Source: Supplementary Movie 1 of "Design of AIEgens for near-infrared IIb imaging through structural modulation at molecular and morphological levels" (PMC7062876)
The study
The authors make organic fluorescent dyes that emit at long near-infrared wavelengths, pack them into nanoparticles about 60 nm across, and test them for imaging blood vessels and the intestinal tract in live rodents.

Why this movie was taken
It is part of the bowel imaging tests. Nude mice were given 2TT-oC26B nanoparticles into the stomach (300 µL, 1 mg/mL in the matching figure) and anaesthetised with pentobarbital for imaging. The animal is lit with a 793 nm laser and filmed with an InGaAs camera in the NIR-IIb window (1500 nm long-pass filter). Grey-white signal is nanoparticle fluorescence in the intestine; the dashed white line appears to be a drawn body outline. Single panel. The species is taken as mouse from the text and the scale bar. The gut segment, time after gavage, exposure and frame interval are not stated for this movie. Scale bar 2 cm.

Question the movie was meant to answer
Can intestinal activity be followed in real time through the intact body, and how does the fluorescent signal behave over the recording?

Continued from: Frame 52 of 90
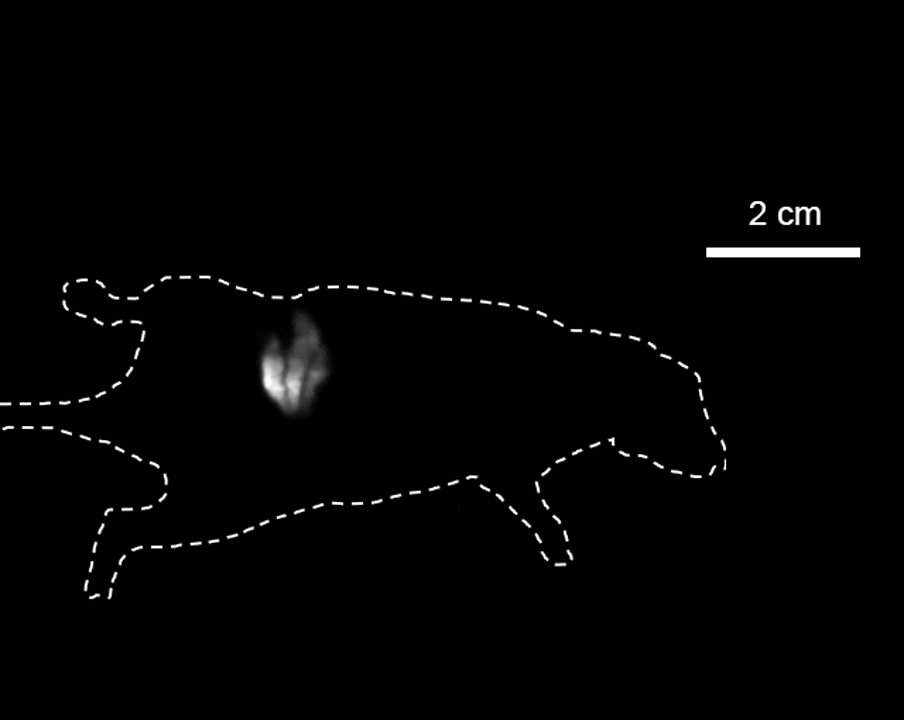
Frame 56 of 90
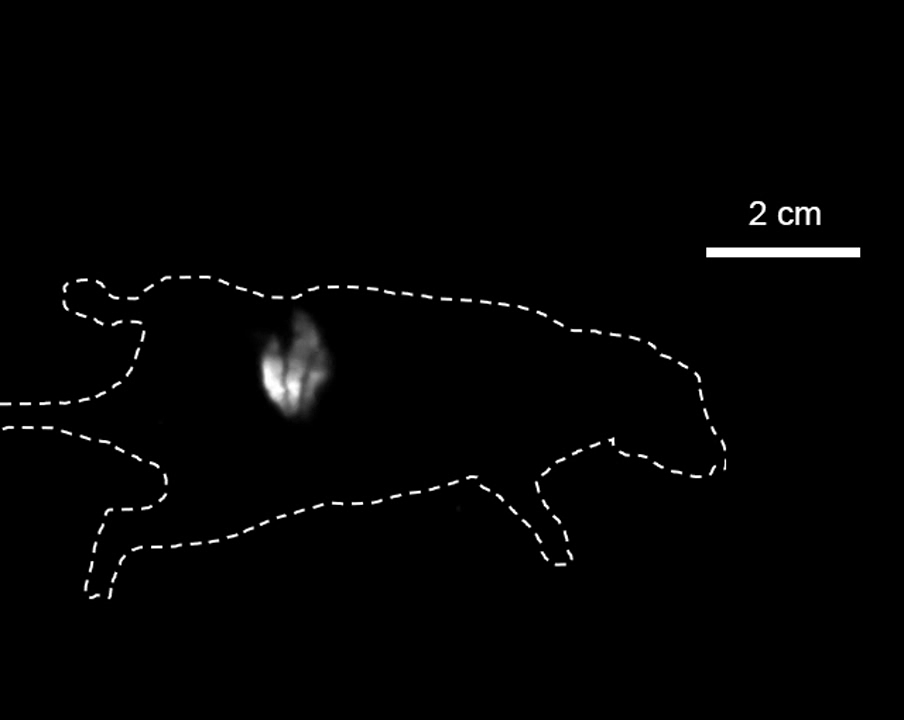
The gut loops brighten almost in place, so this looks like a rise toward the skin or a slight rotation rather than a contraction. The cluster and its dorsal tip show almost no tailward slide, and in the last step they begin to move slightly toward the belly instead. The tail-side loop's middle stretch brightens gradually throughout, while the middle and head-side loops gain mostly in the last step, when the next tailward leg of the regular swing is due. A slower rise of the gut may therefore be adding to the breathing-like movement. A change in laser output could add to a shared gain, but would not by itself sharpen the clefts between loops.

The tail-side loop's mottled belly end becomes a smoother, tapering column. Suspension may be evening out along a relaxed lumen, though the brighter signal could also mask the mottling; either way, no second contraction follows within these frames. The belly-side half of the head-side loop becomes clearer again, as it has reversibly before, so refilling remains unlikely. No new segment fills, and propulsion is still undetected.

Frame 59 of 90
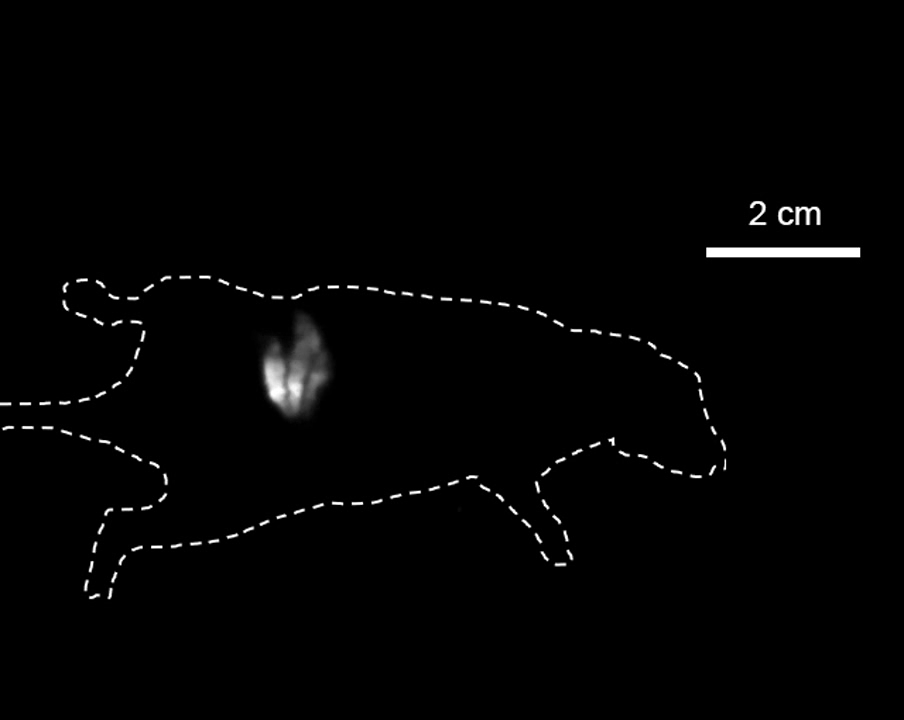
The tail-side loop may be starting a second mixing contraction near the site of the first. Its smooth, tapering column breaks up: the middle stretch dims, especially along its tail-side edge, while a rounded bright pocket stands out near the belly end without gaining signal itself. Circular muscle tightening around the middle stretch could leave suspension held in this pocket, as I proposed at frame 11. The pocket appears before most of the headward movement, so that recoil alone does not explain it.

The evidence is still weak, because no notch forms beyond the faint unevenness seen at rest. The whole cluster also moves 0.1–0.3 mm toward the belly over these frames, dorsal tip included, a slower shift than the regular swing and not part of its usual path. The middle loop dims around a more compact bright patch, and in the last step the cluster slides headward by about 0.2–0.3 mm as the signal falls more widely. Sinking or rotation during this displacement could therefore unmask a pocket that frame 56's stronger signal hid. Deepening of a notch would favour contraction. No new segment fills, so net transport is still undetected.

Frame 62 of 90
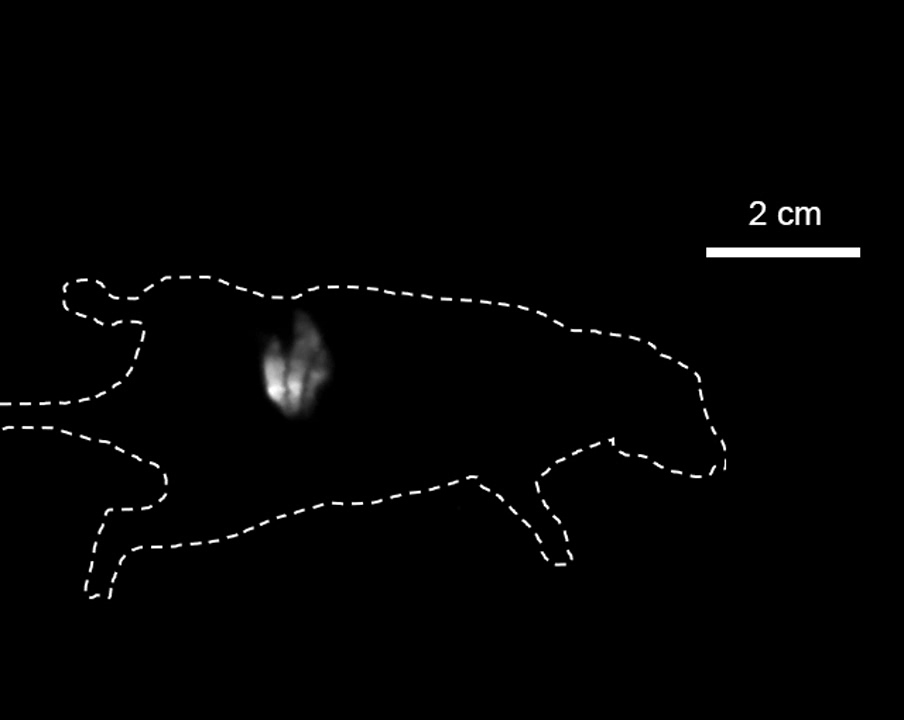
The tail-side loop's possible second mixing contraction persists, and weak tightening of its circular muscle becomes somewhat more plausible. Its middle stretch keeps dimming gradually, while the rounded pocket near its belly end stays bright and is more sharply set off. The cluster and its dorsal tip barely move sideways over these frames, so the recoil noted at frame 59 cannot account for the continued change. A partly narrowed stretch, holding less suspension above a relaxed pocket, would look like this and would repeat the pattern seen early in the first contraction.

The case is still incomplete. The pocket does not clearly enlarge or brighten, as it should if it were receiving the displaced suspension, and the loop's outer edge shows no deep notch. The middle loop also dims modestly around its compact bright patch, and the head-side loop fades slightly, so all three may be sinking or rotating slowly away from the skin. No new segment fills, so any squeezing remains local and propulsion is still undetected.

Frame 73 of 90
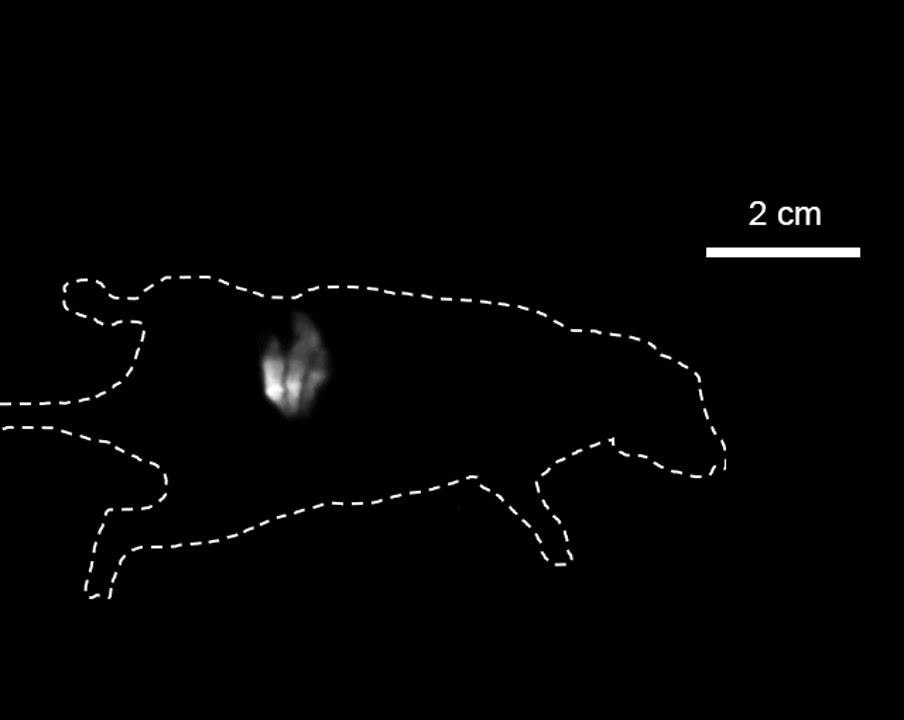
The gut completes further regular passive swings, and the tail-side loop's possible second contraction does not develop. The loops and dorsal tip slide tailward by about 0.3 mm to a limit at frame 64, return in a single step, move farther headward until about frame 70, then slide tailward again by 0.2–0.4 mm and stay there. The two limits are seven to eight frames apart, as before, so breathing remains the likely cause. On a slower time scale, the whole cluster also drifts 0.1–0.3 mm farther toward the belly until about frame 70, then eases partly back.

The rounded pocket near the belly end of the tail-side loop persists through these movements, so it is a fairly stable collection of suspension rather than a product of one recoil. Its neighbouring middle stretch, however, stops dimming by frame 64 and then regains about a tenth of its signal, and no notch forms between them. Tightening circular muscle should have narrowed that stretch further, so the contraction suggested at frames 59 and 62 is now less likely; a weak, held tone remains possible, as does a slow turn of the loop during the belly-ward drift. The middle loop keeps its bright patch, and no new segment fills, so propulsion is still undetected.

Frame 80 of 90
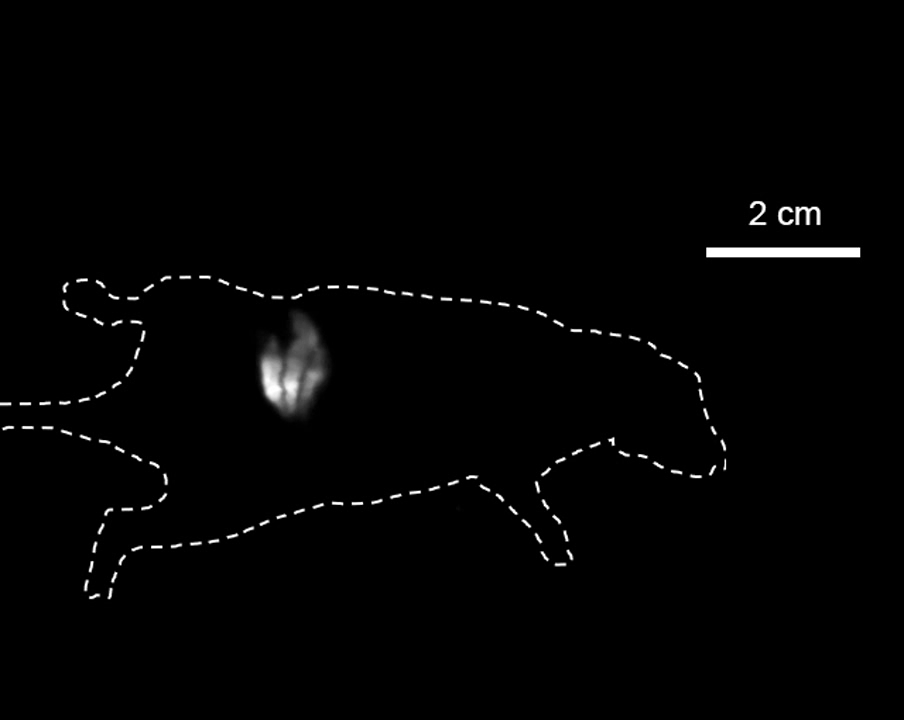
The tail-side loop now looks more relaxed than contracted. Its middle stretch brightens gradually by about a tenth along the tail-side edge, and the rounded pocket near its belly end blends back toward one broad, continuous column. Suspension spreading evenly through a slack lumen would look like this, which further weakens the second contraction suggested at frames 59 and 62. Relaxation from a weak, held tone remains possible, but without a notch it cannot be told from a change of depth.

The gut meanwhile swings headward until frame 76 and then tailward by 0.4–0.5 mm, one of its largest excursions, reaching frame 80 about eight frames after the last limit. The head-side loop and the middle loop's bright patch brighten only on this tailward leg, as in earlier swings, and the clefts become clearer. The tail-side loop, by contrast, begins to even out while the gut is still moving headward, so its change is not just part of the swing. The cluster also eases back from its belly-ward displacement, so slow rotation toward the skin is a good alternative to relaxing muscle. No new segment fills, and propulsion is still undetected.

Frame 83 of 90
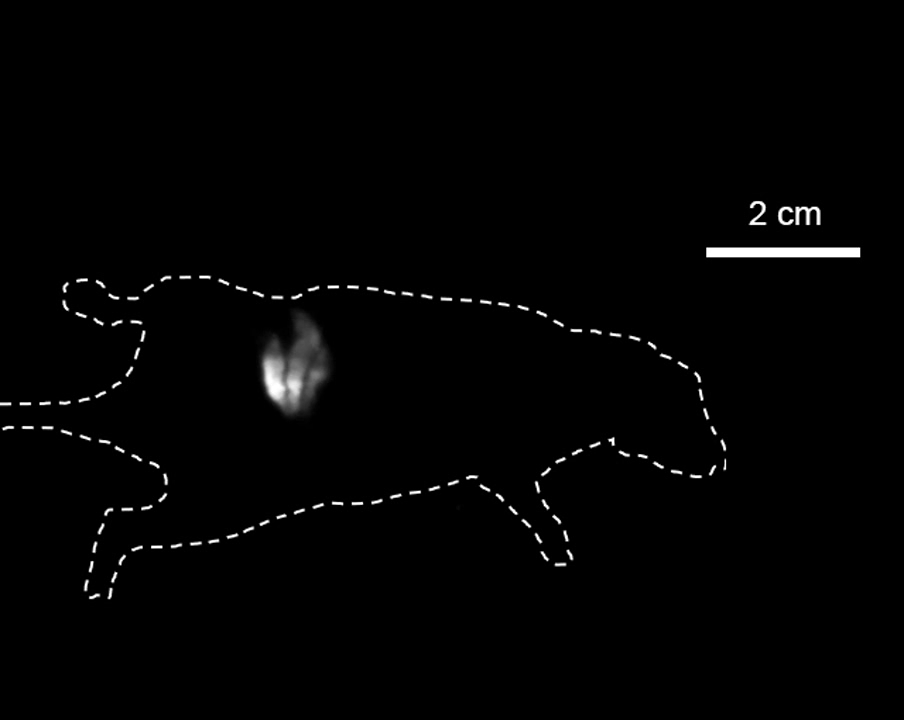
The gut loops recoil again, reversing much of the tailward slide seen at frame 80. The cluster and its dorsal tip move headward by roughly 0.3 mm over three steps, about half of it in the first, and the belly end draws in slightly. Release by the diaphragm or abdominal wall remains the likeliest cause, as this is the usual return leg of the regular swing. The belly-side half of the head-side loop dims, mostly in the first step, without dye appearing farther along its lumen, so its latest gain again looks like a change of depth or angle rather than filling. The middle loop's bright stretch also weakens modestly.

The tail-side loop behaves differently: it stays bright and even gains slightly, and its middle stretch and belly-side pocket remain joined in one smooth column. Its evening-out therefore outlasts the recoil, which makes a slack lumen somewhat more plausible. A rotation that deepens the head-side loop while keeping this one near the skin could also explain the contrast. No notch forms and no new segment fills, so neither renewed contraction nor propulsion is evident.

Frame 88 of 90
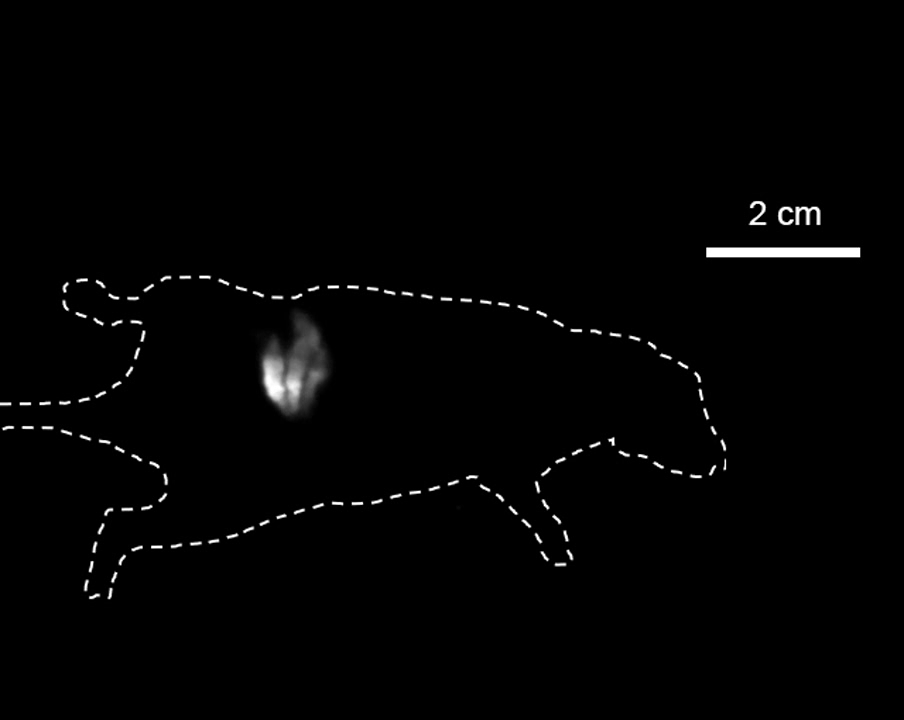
The gut keeps swinging rather than settling. The loops and dorsal tip slide tailward by 0.2–0.3 mm to a limit at frame 86, six frames after the one at frame 80, and return most of the way by frame 88. The head-side and middle loops brighten as the gut comes tailward, with clearer clefts between them, and fade again on the way back. The middle loop's compact bright patch is part of this, as it was at frame 43, so mild circular-muscle tightening there is not needed to explain it; a small rise or rotation toward the skin is enough.

The tail-side loop keeps one continuous column, with only slight unevenness between its middle stretch and belly-side pocket and no deep notch, and its brightness hardly follows the swing. A slack lumen still fits, though without a further contraction to compare, the early notch remains the best candidate for active mixing. The labelled contents still occupy the same loops and no new segment fills, so propulsion remains undetected.

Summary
The gut's smooth muscle, paced by interstitial cells of Cajal and coordinated by enteric neurons, mixes and propels luminal contents; here those contents carry the dye. Times are frame numbers because the interval is unknown. From frame 1, the labelled suspension filled one cluster of about three loops in the rear trunk, with no detectable stomach signal. The commonest event was a shared swing: all the loops and the dorsal tip slid tailward and back by about 0.2–0.5 mm every six to eight frames, from the first frames to the last (tailward limits near 2, 10, 17, 23, 30, 37, 43, 50, 57, 64, 72, 80 and 86), and the head-side loop usually brightened by about a quarter each time. Breathing probably drove it. The clearest candidate for active motility came early and was slower: between frames 3 and 20 the tail-side loop developed a notch about 0.2 mm deep beside a bright pocket, and by frames 28–30 the notch had faded in place and the contents rejoined. This fits a local mixing contraction that then relaxed. At frames 59–73 a pocket reappeared there while the neighbouring stretch dimmed, but without a notch and while the whole cluster was displaced toward the belly side; it blended away by about frame 80. No new segment filled.

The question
Partly. The intestinal contents remain visible through the intact body in every frame, with loops and clefts a few millimetres wide or less resolved and movements of 0.1–0.2 mm detectable. The signal persists but is not constant: compared at the same point of the swing, it falls by about a sixth by frames 64–72 and recovers to about nine tenths of its starting value by frame 86, with local changes on top. The recovery argues against bleaching alone. Most of the quick fluctuation is the shared swing, which looks passive because all the loops move at the same moment. The notch of frames 11–28 is the best evidence for a contraction. Peristalsis, net transport and a contraction rhythm are not shown. Without the frame interval, neither speed nor real-time performance can be judged.

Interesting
1. The tail-side loop narrowed and relaxed at one site over about 25 frames, spanning three or so of the shared swings, without the notch travelling. It is therefore too slow to be one breath and could be segmentation persisting under pentobarbital; confidence is moderate to low, because slow rotation could mimic it, and the pocket itself did not measurably gain signal. Simultaneous ultrasound, and repeats with a muscle relaxant such as atropine, would test it.

2. A rounded pocket stood out near the same belly-side end twice (frames 11–22 and 59–73), each time because the neighbouring stretch dimmed by about a fifth or more. Only the first had a notch. The site may be a preferred contraction site, or a bend or caecal fold revealed when the loop turns, as the belly-side drift of the second episode suggests. Confidence in the recurrence is moderate, and in its cause low. Micro-CT with oral contrast, or dissection straight after imaging, would identify the segment.

3. The shared swing is regular, about seven frames per cycle, and simultaneous in every loop. Confidence that it is passive is high; that breathing drives it, moderate, because its rate in seconds is unknown and undersampling of a faster rhythm is possible. Rate alone might not decide it: segmentation in anaesthetised mice runs near 0.4 Hz (PMC7966380), and breathing can be slowed to about 0.7 Hz under isoflurane (PMC9345384). Timestamped imaging with a respiration sensor, or during a brief ventilator pause, would separate the two.

